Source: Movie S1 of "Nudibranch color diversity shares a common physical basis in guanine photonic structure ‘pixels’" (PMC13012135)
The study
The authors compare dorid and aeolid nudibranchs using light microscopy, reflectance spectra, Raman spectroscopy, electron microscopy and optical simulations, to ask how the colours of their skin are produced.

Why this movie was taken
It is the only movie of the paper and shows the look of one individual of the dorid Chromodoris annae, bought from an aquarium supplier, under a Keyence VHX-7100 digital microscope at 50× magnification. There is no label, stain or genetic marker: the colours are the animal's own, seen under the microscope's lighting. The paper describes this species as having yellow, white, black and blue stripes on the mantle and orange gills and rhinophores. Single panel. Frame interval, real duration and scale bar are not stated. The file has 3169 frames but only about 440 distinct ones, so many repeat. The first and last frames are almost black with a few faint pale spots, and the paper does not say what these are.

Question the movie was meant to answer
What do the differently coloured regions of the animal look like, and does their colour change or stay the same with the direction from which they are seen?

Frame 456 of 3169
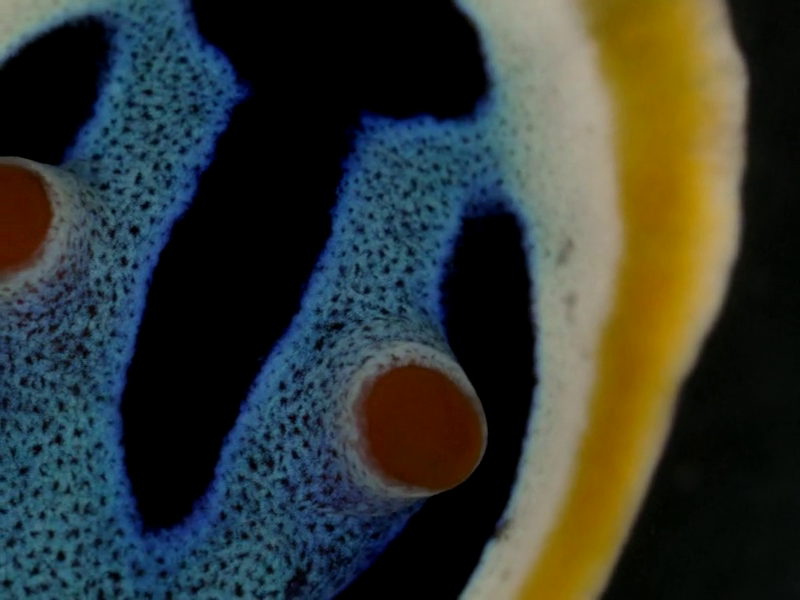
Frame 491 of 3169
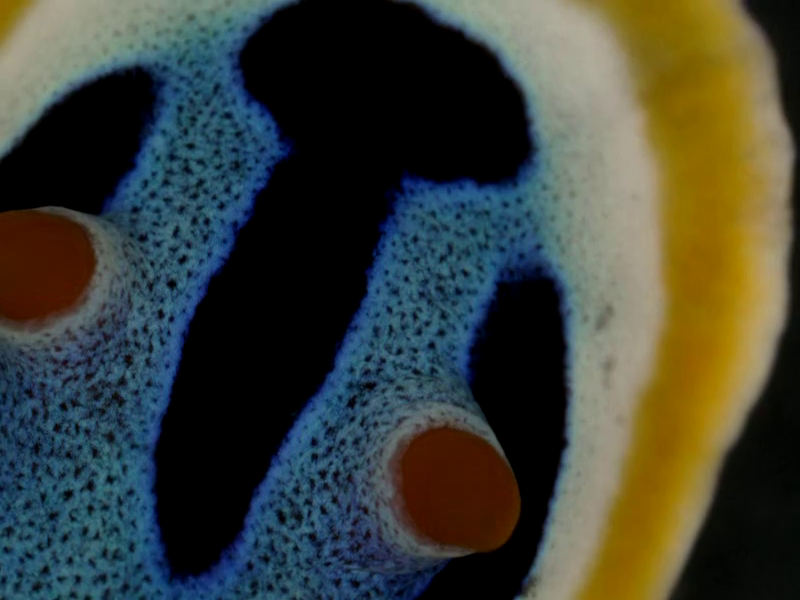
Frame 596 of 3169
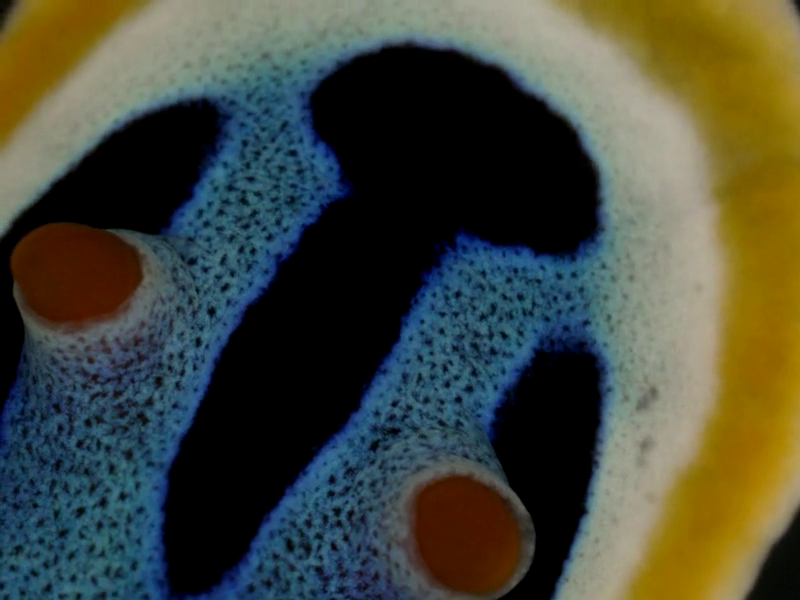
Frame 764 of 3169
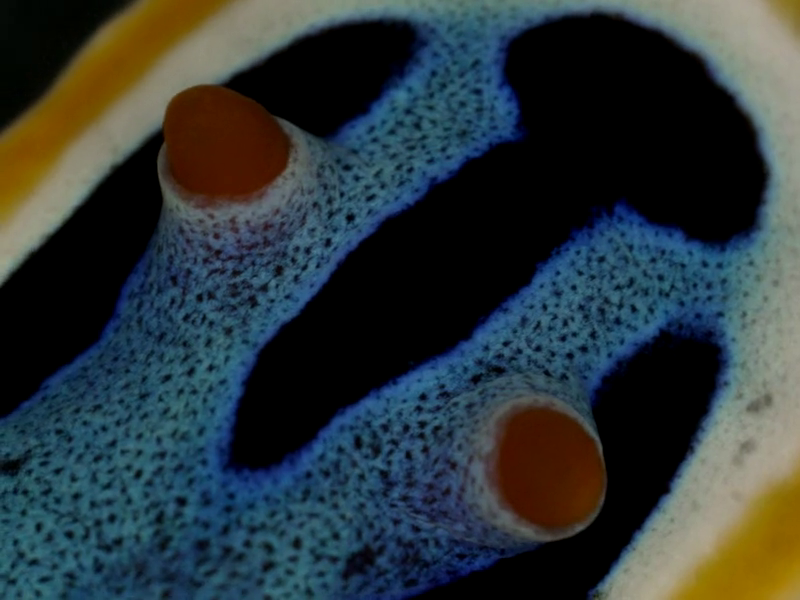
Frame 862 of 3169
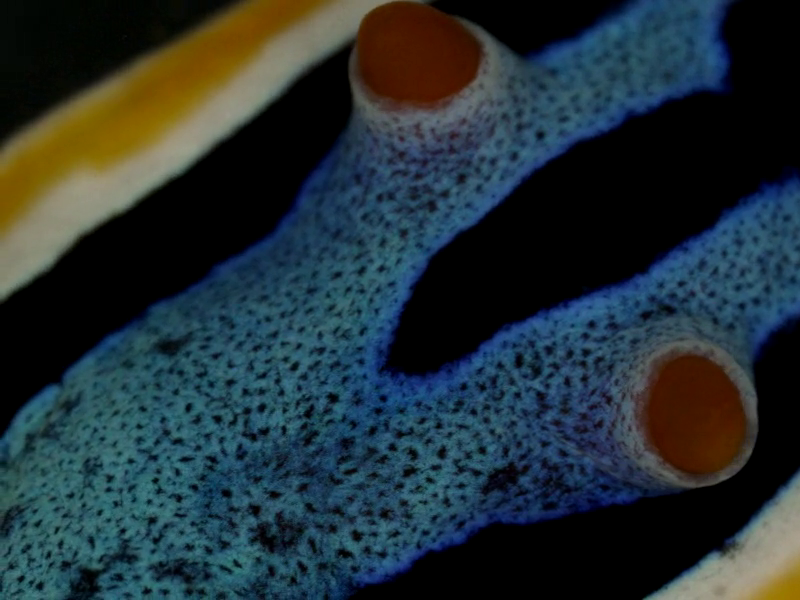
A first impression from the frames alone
Narrow deep-blue border follows the black stripes on every side, but is not evident at the mantle rim against the dark surroundings. The teal skin deepens to saturated blue in a thin band along most black stripes, whichever way the stripe runs (448, 764, 1520, 2683). White-to-black borders carry only a faint bluish-cyan line. The pale mantle rim against the dark surroundings shows no comparable band, and the blue lies on both sides of a stripe. Simple lateral colour fringing by the lens should give opposite tints on opposite sides and should also mark the rim. This makes a skin origin more likely than my summary allowed. Inference: reflectors thin out, shrink or lose long-wavelength backscatter where black material increases, so one reflector system could give several hues.

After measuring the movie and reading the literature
Deep-blue edging around a sea slug's black stripes
In the one Chromodoris annae filmed, the turquoise skin turns a deeper, purer blue in a thin band beside most of its black stripes, though not beside the gills, and image checks show this is not a lens fringe; its cause cannot be read from the movie.

What the movie cannot show comes first. It is one animal, filmed in uncalibrated colour, with no spectra, rotation or sections, so the cause of the edging is untested. And it is not on every border: in 10 of 68 sampled frames, all around the gills and hind mantle, it is weak or missing, and one hind border is plainly without it.

Elsewhere it is clear. Beside the black stripes of head, back and tail the turquoise deepens over roughly 10-20 pixels into a saturated blue. The blue/green ratio is more than 1.2 times the interior's in 58 of 68 frames. White borders carry only a thin cyan line.

A lens fringe was the obvious suspect. Against it, green lags blue by 2-3 pixels wherever the border lies and whichever way it faces. At equal green, the border is bluer than dim interior pixels in 59 of 68 frames. Best of all, the animal offers edges that merely hang over the same black: the mantle edge fades through warm tones in 15 of 15 frames and the rhinophore sheath in 8 of 8. The rim against the background is warm too, as the first reader said. So where the band occurs, it belongs to the skin border.

For the cause, the first reader's phrase 'lose long-wavelength backscatter' fits best. Superficial guanine reflectors overlapping black pigment would lose the broadband light from below and look purer blue. Stills in Fig. 1 show coloured grains among the pigment at a stripe, and the paper puts the reflectors above pigments. Melanin that saturates structural blue is known in stingrays and birds.

Some results resist this. Black patches within the blue field have no band in 7 of 7 frames. In 24 of 68 frames the band's blue exceeds the interior by more than 10 units, as a reflector change would predict; but in 32 frames there is no excess, and a camera colour matrix could create some of it. The reader's thinner or smaller reflectors thus remain possible and unproven.

The source paper shows the edging in its Fig. 1, more broadly in C. willani, but I found no description or measurement of it. Some Phelsuma geckos have blue rings around dark spots. This is a real but modest new case of a known kind. Microspectra across one border, and sections at a stripe, a patch and mid-field, would decide.

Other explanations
1. Reflectors themselves change at the border (shorter pitch or more short-wavelength pixels), about 22%, alone or added. For: blue excess in 36 of 68 frames; no band at patches, 7 of 7; the narrow waist at 1519 is bluer well inside (interior B/G up to 1.54); the paper says pitch and pixel mix set hue. Against: the excess is absent or negative in the other 32 frames; no section of a border.
2. Lateral loss of deep-travelling red/green light into the stripe without overlap, about 8%. For: same channel order on white and blue sides. Against: the frames with blue excess; no band at patches; a teal edge directly on black without blue, though that edge may be a fold.
3. Lens or camera artefact as sole cause, about 3%. Against: position and direction bins, warm occluding edges over the same black. For: black is clipped to 0, so the darkest pixels' saturation is exaggerated; RGB is uncalibrated.
4. A separate blue pigment, about 2%: not excluded by the movie; the paper assigns the blue to guanine.

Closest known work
PMC13012135 (source, opened): same species and borders visible in Fig. 1; band not described or measured. What is left as new: the measured stripe-border hue band, its controls, its absence at patches and at one hind border.
PMC4021644 (Phelsuma geckos, opened at passages): nearest pattern; some species have lateral dark spots 'sometimes surrounded by a blue ring', with guanine multilayers giving blue/green; melanophores reported not to contribute significantly to blue/green variation.
PMC11266302 (ribbontail stingray, opened at passages): nearest mechanism; melanophores as broadband absorbers that help saturate guanine blue; no stripe-border band in the passages read.
PMC12285719 (tanager feathers, opened at passages): black underlayers raise saturation of structural colour; feathers.
PMC7738553 (zebrafish iridophore types and stripe micro-environment; abstract opening only, not opened).
PMC7664011 (Chromodoris phylogenomics, opened at passages): no border optics there.
PMC13143038 (PNAS item linked to the source): tried, not available.

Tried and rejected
Lateral fringing: rejected by field and direction bins. Axial fringing, black crushing or chroma blur as sole cause: rejected by edges over the same black and matched green. 'Every stripe border has it': rejected. 'Any black neighbour is enough': not supported. Blue excess as a general feature: rejected, 36 of 68. First rhinophore control returned no profiles, redone with an orange-tip mask. Could not be run: angle dependence at a fixed border, focus series, rotation by 180 degrees, width in micrometres (no scale bar).

